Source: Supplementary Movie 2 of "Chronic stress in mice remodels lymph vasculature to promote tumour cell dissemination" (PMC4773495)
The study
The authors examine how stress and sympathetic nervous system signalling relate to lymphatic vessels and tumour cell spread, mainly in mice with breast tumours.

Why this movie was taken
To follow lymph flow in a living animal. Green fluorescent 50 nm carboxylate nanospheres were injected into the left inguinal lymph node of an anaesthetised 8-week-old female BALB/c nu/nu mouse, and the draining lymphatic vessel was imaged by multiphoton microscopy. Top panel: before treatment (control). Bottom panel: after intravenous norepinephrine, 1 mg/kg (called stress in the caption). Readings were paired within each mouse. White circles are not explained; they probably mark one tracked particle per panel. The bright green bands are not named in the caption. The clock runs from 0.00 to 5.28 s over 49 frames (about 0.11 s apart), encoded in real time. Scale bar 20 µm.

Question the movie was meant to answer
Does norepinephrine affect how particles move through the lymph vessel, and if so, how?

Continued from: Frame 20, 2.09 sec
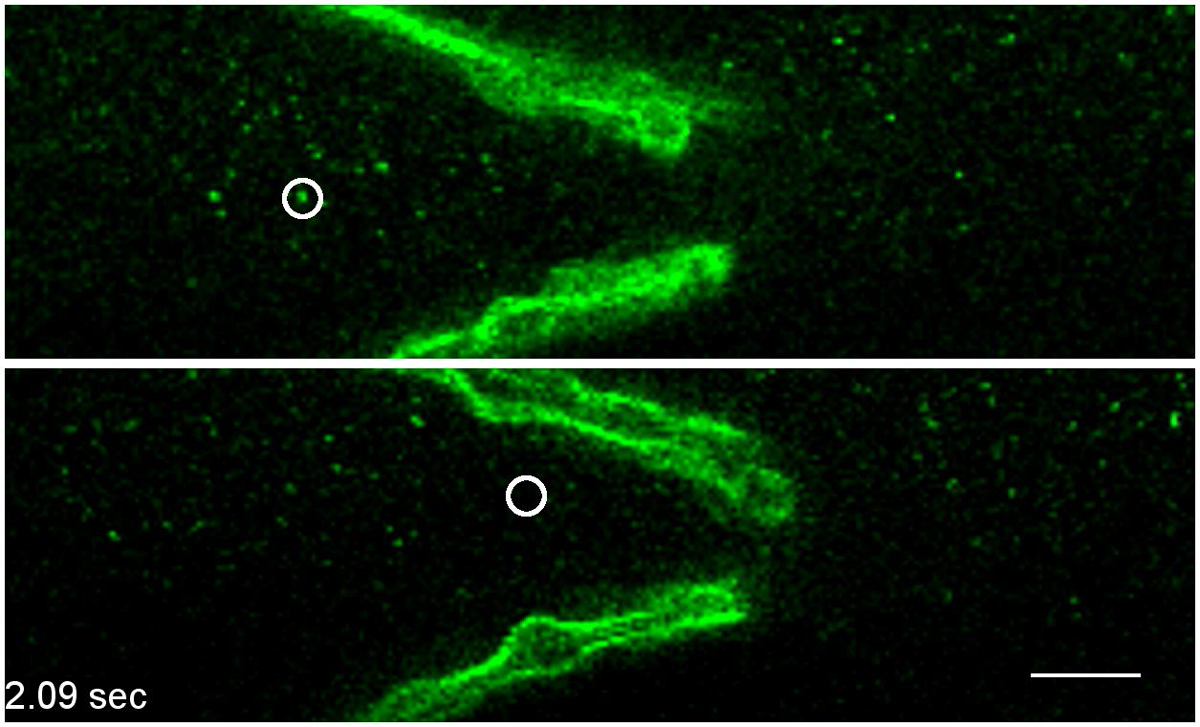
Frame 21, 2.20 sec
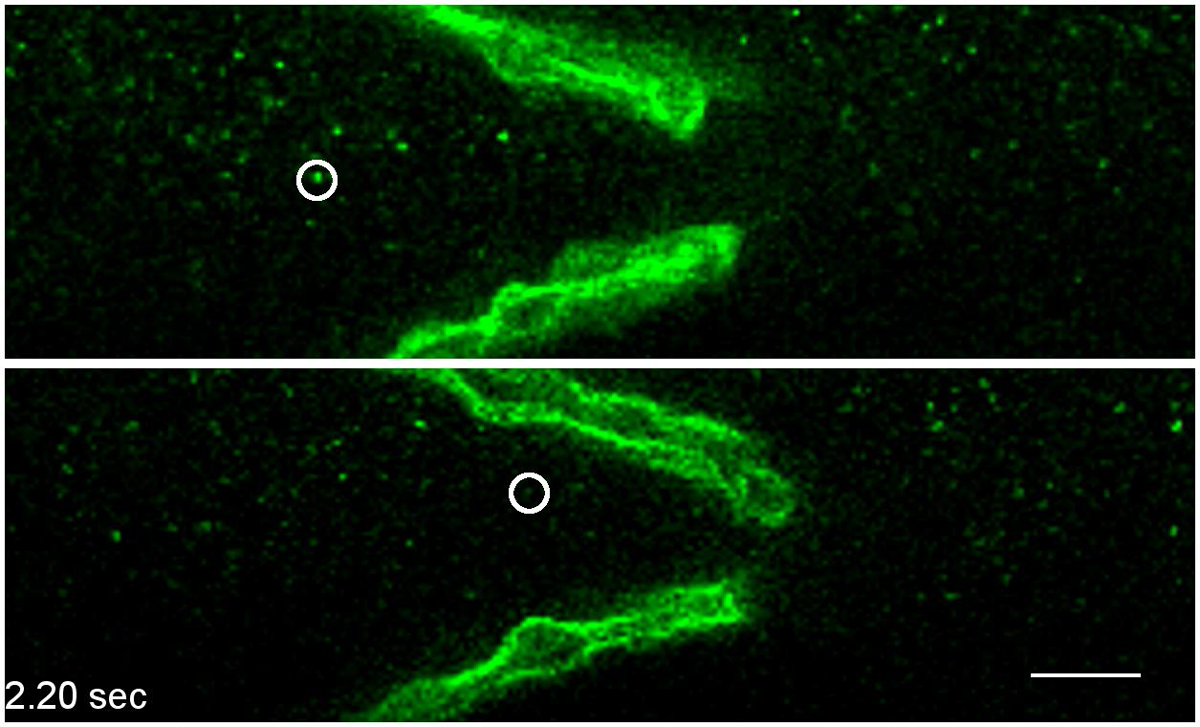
Before treatment, the vessel shifts bodily within its surroundings, as it did at 0.11–0.22 s and as the treated vessel did earlier, so such displacement does not require norepinephrine and breathing or another body movement becomes more likely. Both leaflet tips move together, about 3–4 µm sideways and 1.5–2.5 µm downstream, while the valve stays open. The circled nanosphere moves 2.6 µm downstream and 3.3 µm sideways, nearly matching the tips, so its apparent advance of about 24 µm/s is mostly tissue motion. Neighbours on both sides advance about 3 µm, suggesting that lymph gains perhaps 1 µm on the leaflets; this is only a slight recovery from the stall.

After norepinephrine, the valve is still and lymph starts forward again after its backward slip. Recognisable particles advance about 0.5–1.1 µm (5–10 µm/s), slowest near the leaflet, and the circle gains about 0.5 µm, although its own nanosphere remains hard to see.

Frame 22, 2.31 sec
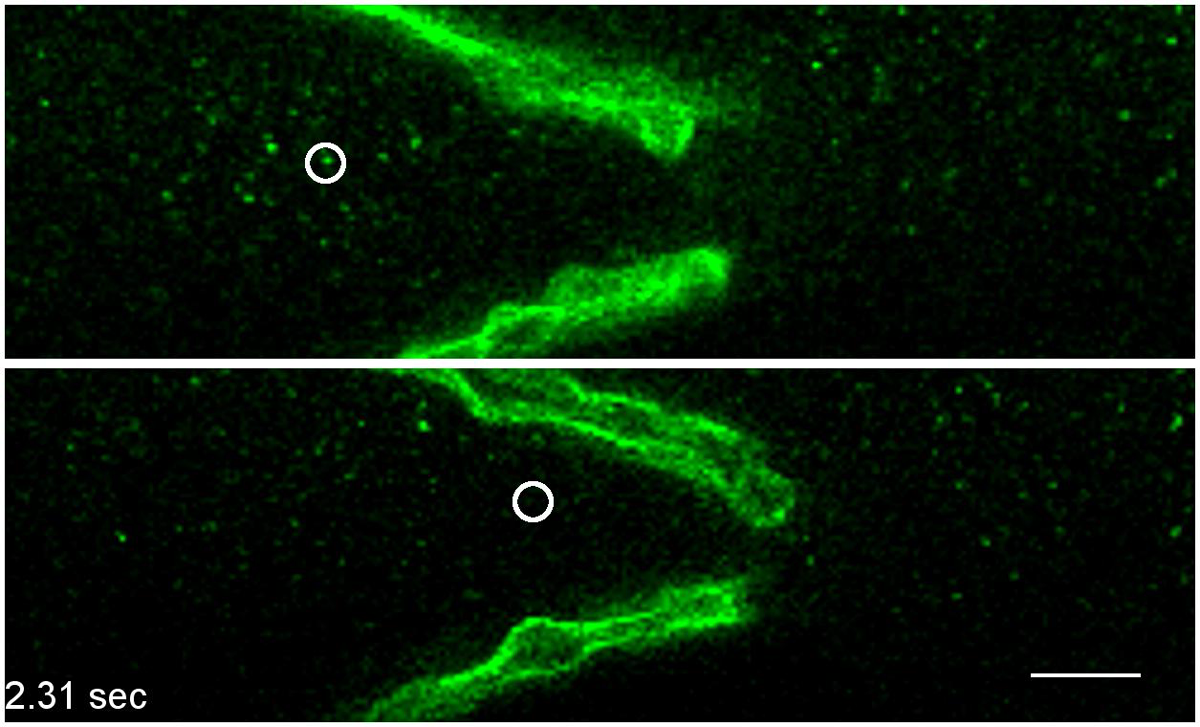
Before treatment, lymph is driven sharply backward as the valve swings back from its displacement. Both leaflet tips return together, about 4 µm sideways and 1.5–2 µm upstream, but particles in the funnel retreat 11–16 µm in 0.11 s, or 100–145 µm/s. The retreat is larger nearer the leaflet tips, as expected where the channel narrows and the same flow must run faster. The previously circled nanosphere can be recognised by its neighbours about 13 µm upstream of its last position. The circle now surrounds a different particle that was carried back from some 15 µm further downstream, so its apparent advance of 1.5 µm hides a reversal. The gap is unchanged, so this pulse passes through an open valve. Its coincidence with the recoil suggests that body movement, possibly a breath, pushes the lymph.

After norepinephrine, the leaflets barely move and lymph continues its slow forward creep. The circle gains about 0.7 µm (6 µm/s), with still no clear nanosphere inside. Recognisable particles advance 0.5–1.2 µm (5–11 µm/s), so gentle flow persists.

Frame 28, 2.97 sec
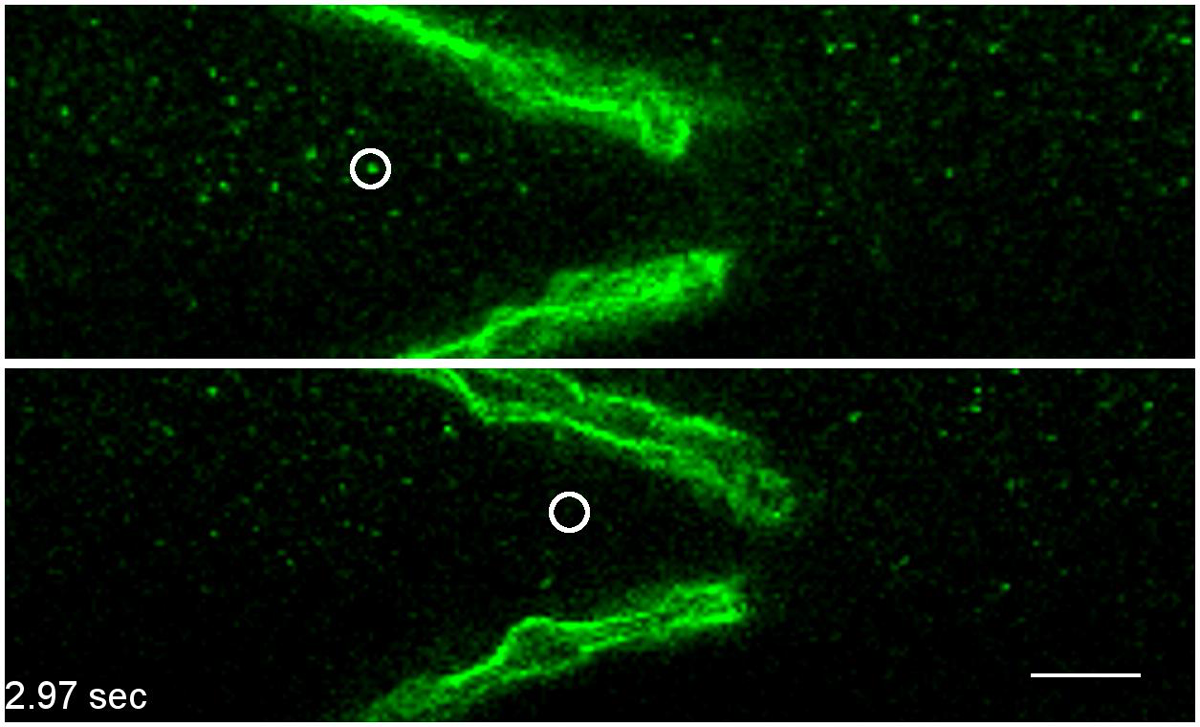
Before treatment, lymph runs forward again after the backward pulse, and faster than during the stall that preceded it, so flow fluctuates rather than simply fading. The circled nanosphere, now clearly visible throughout, hardly advances for the first 0.11 s. It then moves forward in steps of about 1–2 µm, covering 8 µm by the end (about 15 µm/s once moving), and neighbours drift the same way at about 10–15 µm/s. The leaflets hold still, so this is lymph moving rather than tissue. This looks like a rebound that recovers part of the lymph just pushed back.

After norepinephrine, lymph also moves forward through a still valve. A particle beside the leaflet advances steadily by 4 µm (6–7 µm/s), again consistent with wall drag, and particles nearer the middle about 13 µm/s. The circle covers about 6–7 µm (10 µm/s), fastest midway and slowing later, but still has no visible nanosphere inside.

Speeds in the two lymph streams now overlap. Since flow varies this much within each condition, this stretch shows no clear norepinephrine speed-up.

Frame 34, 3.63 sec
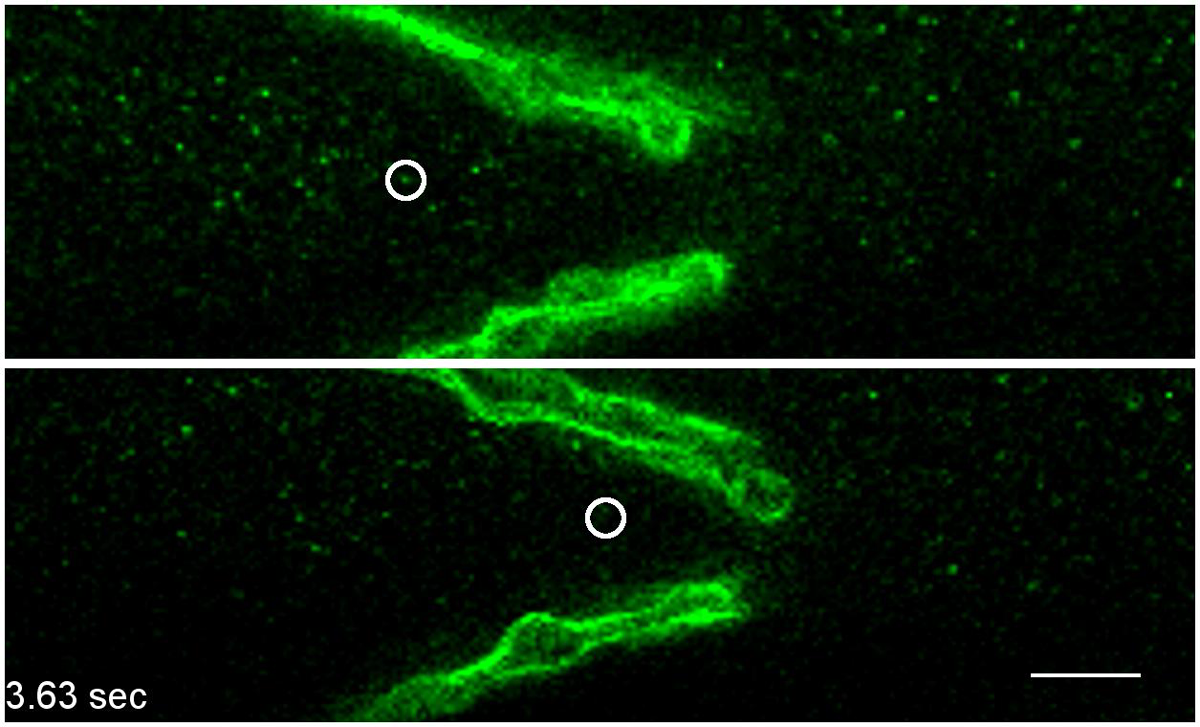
Lymph flows forward through an open, nearly still valve in both conditions, but it fades before treatment and holds up better after norepinephrine. Before treatment, the circled nanosphere starts near 18–20 µm/s, then slows to around 10 µm/s and almost pauses late on, covering about 6.5 µm. Its upstream neighbours fade likewise, from about 10 to 1 µm/s, and those beyond the valve average only about 4 µm/s. It also drifts about 2 µm toward the midline, as expected where streamlines converge between tapering leaflets. After norepinephrine, recognisable particles average about 10 µm/s upstream and 8 µm/s beyond the valve, with fluctuations but no lasting fade. The circle also covers about 6.5 µm, but its nanosphere is barely detectable, so it is the weaker measure.

Because the leaflets hold their positions, these changes probably come from small pressure fluctuations. The circles alone would suggest equal speed, but the surrounding particles favour somewhat faster lymph after norepinephrine. Channel width and depth may differ between recordings, so this stretch cannot assign that to the drug.

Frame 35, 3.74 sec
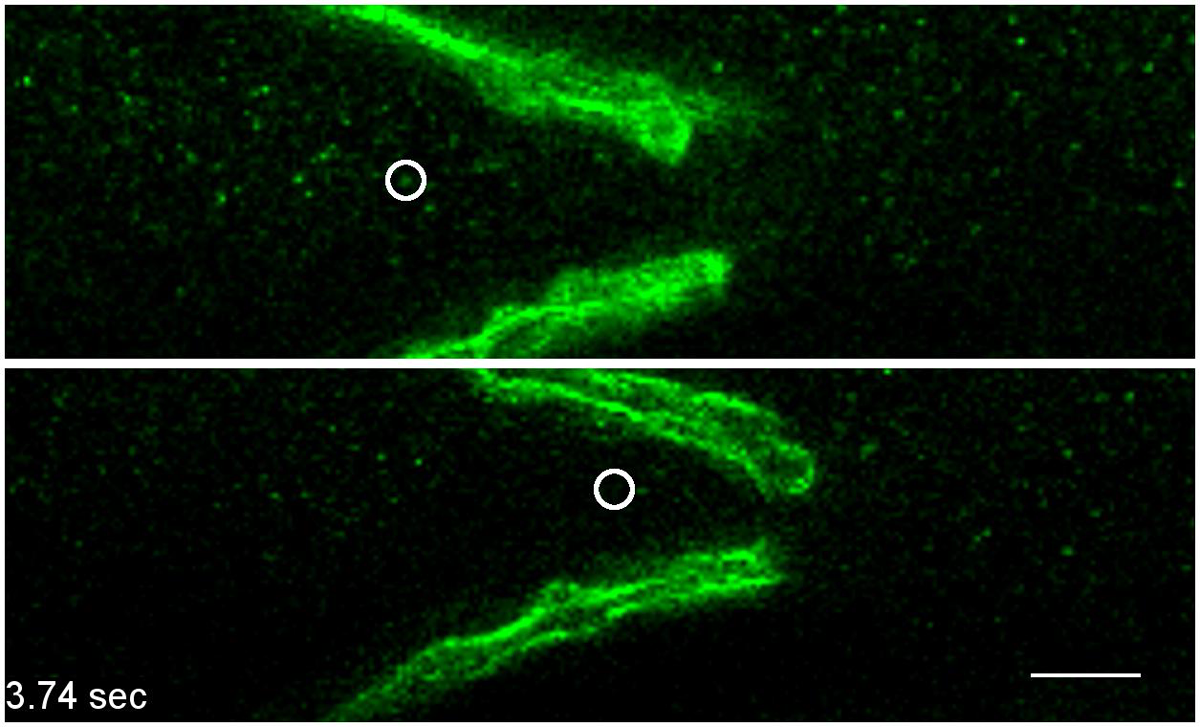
After norepinephrine, the whole valve is jolted again with its surrounding tissue, about 4–5 µm downstream and 5–6 µm sideways. This repeats the size, direction and abruptness of the earlier jump, 1.87 s before. Such a repeat makes breathing a likely cause: mice under deep isoflurane breathe about 40–45 times a minute (PMC10769950), only slightly faster than this, whereas a collecting vessel leaving the same node contracted about 6.5 times a minute (PMC4785392). Two events do not prove a rhythm. The gap narrows by about 2 µm, and the bulge of one leaflet flattens. Passive flexing, a shifted optical plane or line-by-line scanning of a moving valve could do this, and the valve stays open.

The few particles still recognisable beyond the valve appear to ride with the tissue. The circle shifts about 5 µm sideways but only 1.5 µm downstream, falling some 3 µm behind the leaflets; no nanosphere is discernible inside it, so lymph speed cannot be read from it in this interval.

Before treatment, lymph pauses: the circled particle does not advance, recognisable neighbours move under about 1 µm, and the valve remains open.

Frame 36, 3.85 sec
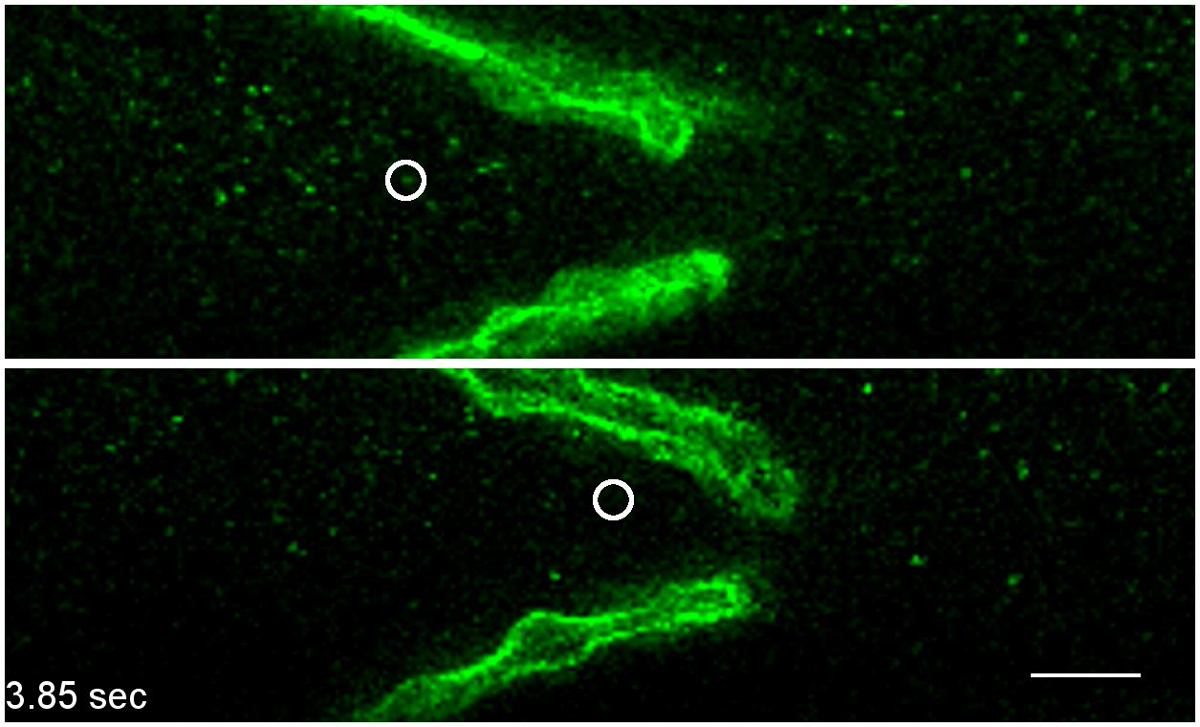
After norepinephrine, lymph is pushed backward again as the valve recoils. Both leaflets return about 4 µm upstream and 5 µm sideways within 0.11 s, so this second jolt reverses as quickly as the first, which favours breathing over a slower lymphatic muscle contraction. Compared with their positions before the jolt, recognisable particles lie 1–4 µm upstream, most in the middle of the vessel, although the leaflets are still about 1 µm downstream of theirs. Lymph has therefore slipped roughly 2–5 µm back through the valve, as after the first jolt. The gap regains about 2 µm and the flattened bulge reappears in one leaflet, so that change was a passing flexure, an optical shift or a scanning effect, not the start of valve closure.

The circle barely moves along the vessel and shifts only about 2 µm sideways. Over the whole excursion it gains about 1.5 µm, but with no nanosphere discernible inside, it does not report this reversal.

Before treatment, lymph remains paused: the faint circled particle stays in place, and the leaflets hold still with the valve open.

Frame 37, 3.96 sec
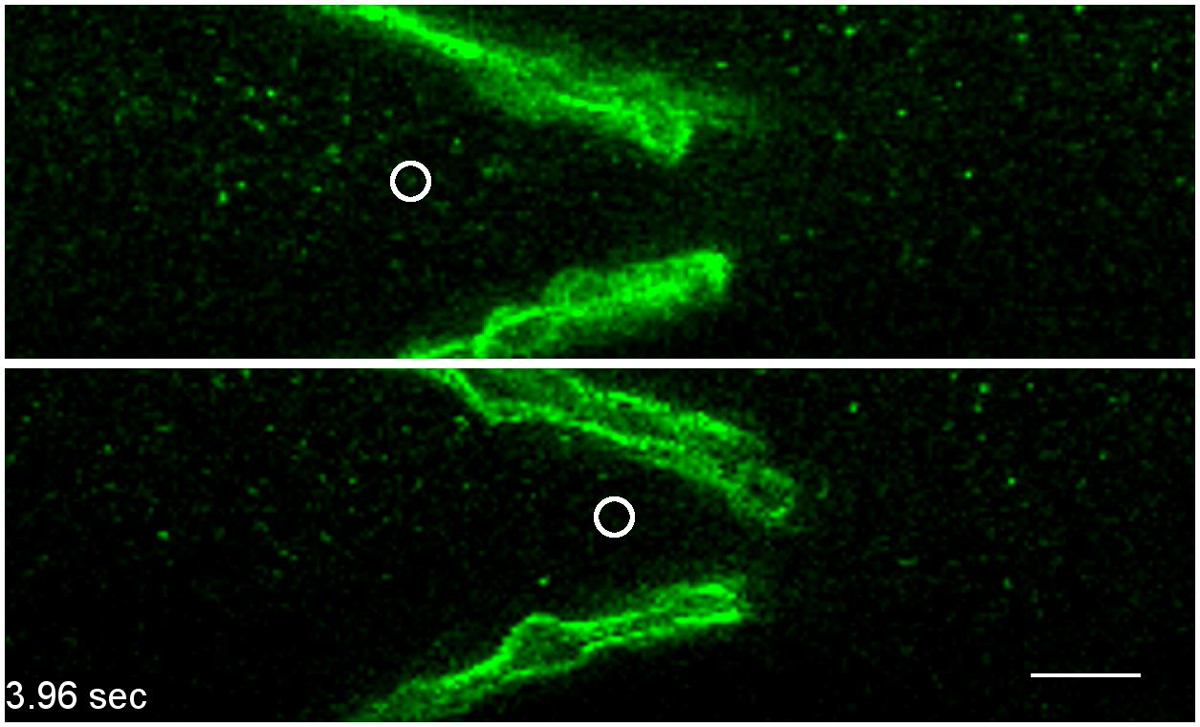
After norepinephrine, the vessel finishes settling after its second jolt, as it did after the first, and lymph completes its backward slip. The valve stays open, and the leaflets slide only about 0.5–1 µm further upstream. Recognisable particles beside the leaflet, in the middle of the vessel and beyond the valve all slip about 2–2.5 µm upstream, more than the tissue, so this is flow. From just before the jolt they have lost about 4–5 µm. No norepinephrine-driven surge accompanies the jolt; like the first, it sets lymph back.

The circle shifts about 3 µm sideways but moves only about 0.2 µm downstream. That completes the sideways return it fell short of last interval, and again no nanosphere is discernible inside.

Before treatment, lymph tentatively resumes its forward creep between still leaflets. The circle advances about 0.9 µm (8 µm/s) and neighbours about 0.5 µm, though one such step is close to tracking error.

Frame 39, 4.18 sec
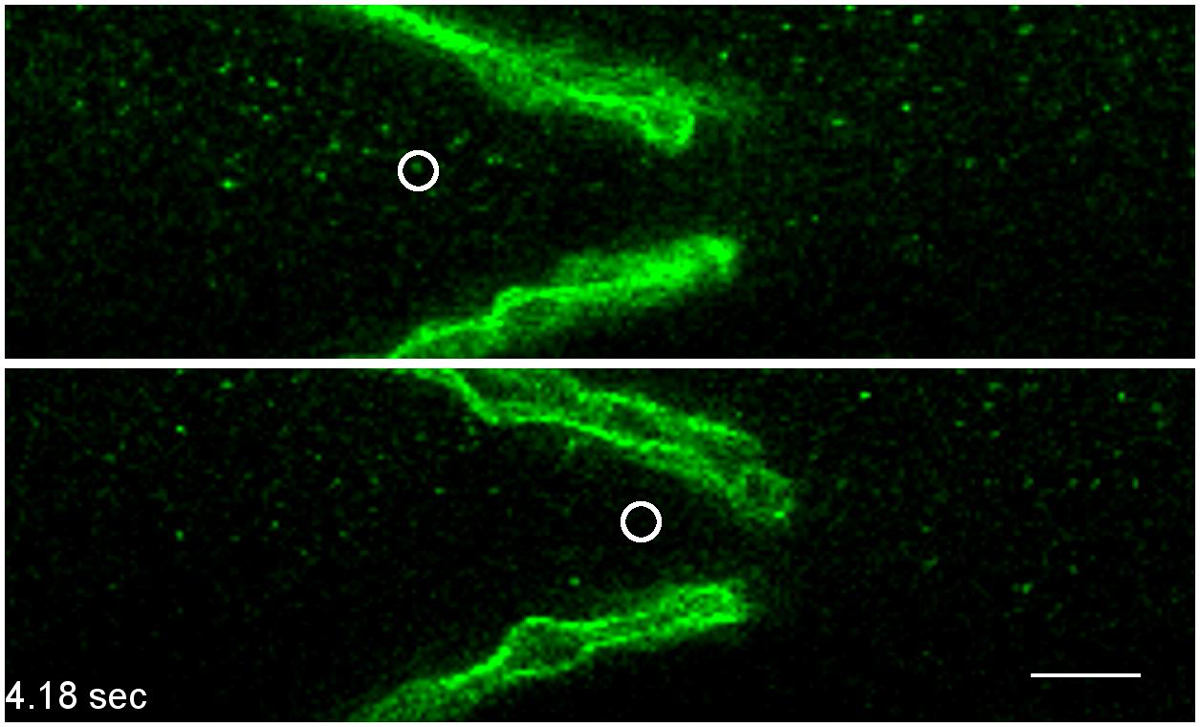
After norepinephrine, lymph resumes clear forward flow once the second jolt has settled. The circle advances nearly 5 µm (about 22 µm/s) in two even steps while the leaflets stay almost still, so this is not tissue motion. No nanosphere is discernible inside it, but recognisable particles upstream and beyond the valve apparently move about 14–16 µm/s over the last 0.11 s. Shared movement on both sides supports a rise in bulk flow, possibly a rebound after the body movement, rather than a drug effect.

Before treatment, lymph is paused for the first step, then the whole valve shifts about 2 µm sideways and 1–2 µm downstream. The circled nanosphere and a neighbour shift by much the same amount, so lymph gains almost nothing on the leaflets. This repeats the control displacement 1.98 s earlier, close to the 1.87 s between treated jolts. A similar rhythm in both conditions makes breathing the likeliest cause and argues against norepinephrine-induced contraction.

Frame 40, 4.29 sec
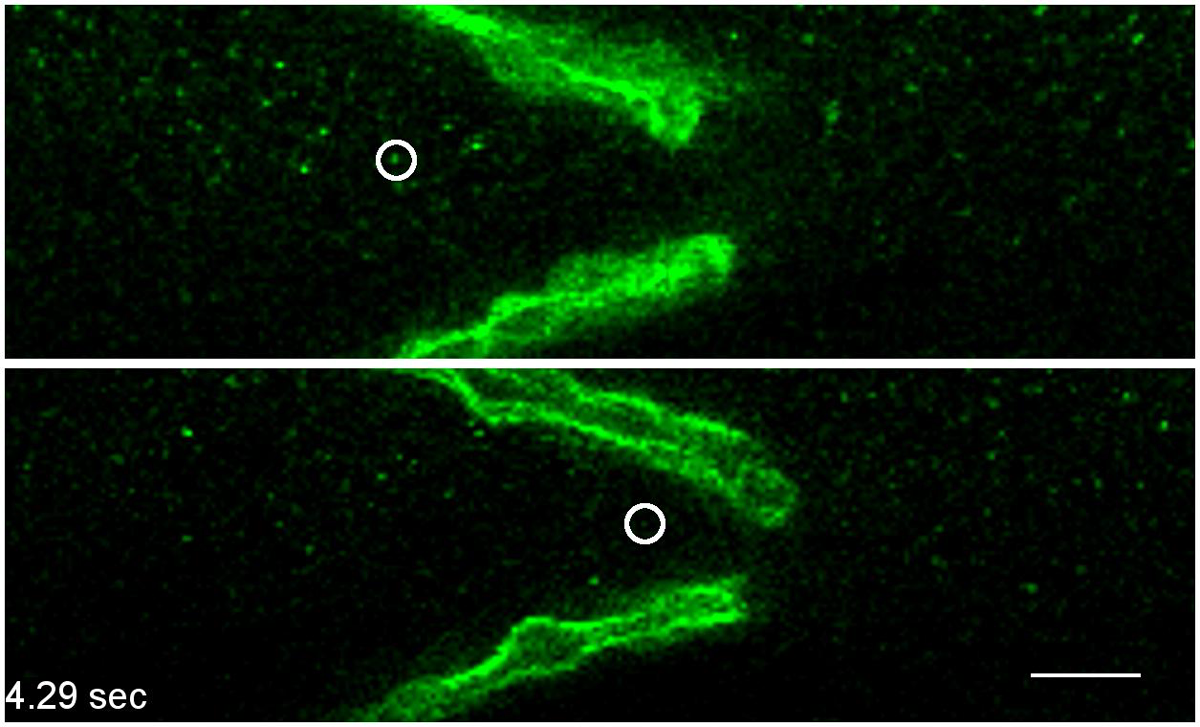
Before treatment, lymph begins to slip backward through the funnel while the vessel is still displaced. One leaflet swings a further 2 µm sideways as its partner starts to return, and the gap stays open, perhaps 1–2 µm wider. The circled nanosphere moves about 4 µm upstream and neighbours in the core about 2–4 µm (roughly 20–40 µm/s), while the leaflet tips shift no more than 1–1.5 µm along the vessel. Particles nearer the far leaflet still ride sideways with it, so the reversal is not yet shared by the whole lymph stream. One tip again turns from a loop into a wedge, as it did during the early backflow at 0.33 s.

Displacement and backflow now recur together in the control at about 0.2–0.3, 2.2–2.3 and 4.2–4.3 s, close to 2 s apart. The early reversal I linked to an adverse pressure difference is therefore more likely lymph pushed by a breathing-like movement.

After norepinephrine, lymph keeps moving forward past almost still leaflets. Recognisable particles advance about 0.9–1.4 µm (8–13 µm/s), while the circle gains about 0.7 µm, still without a visible nanosphere. The opposite flow directions probably reflect different phases of body movement rather than the drug.

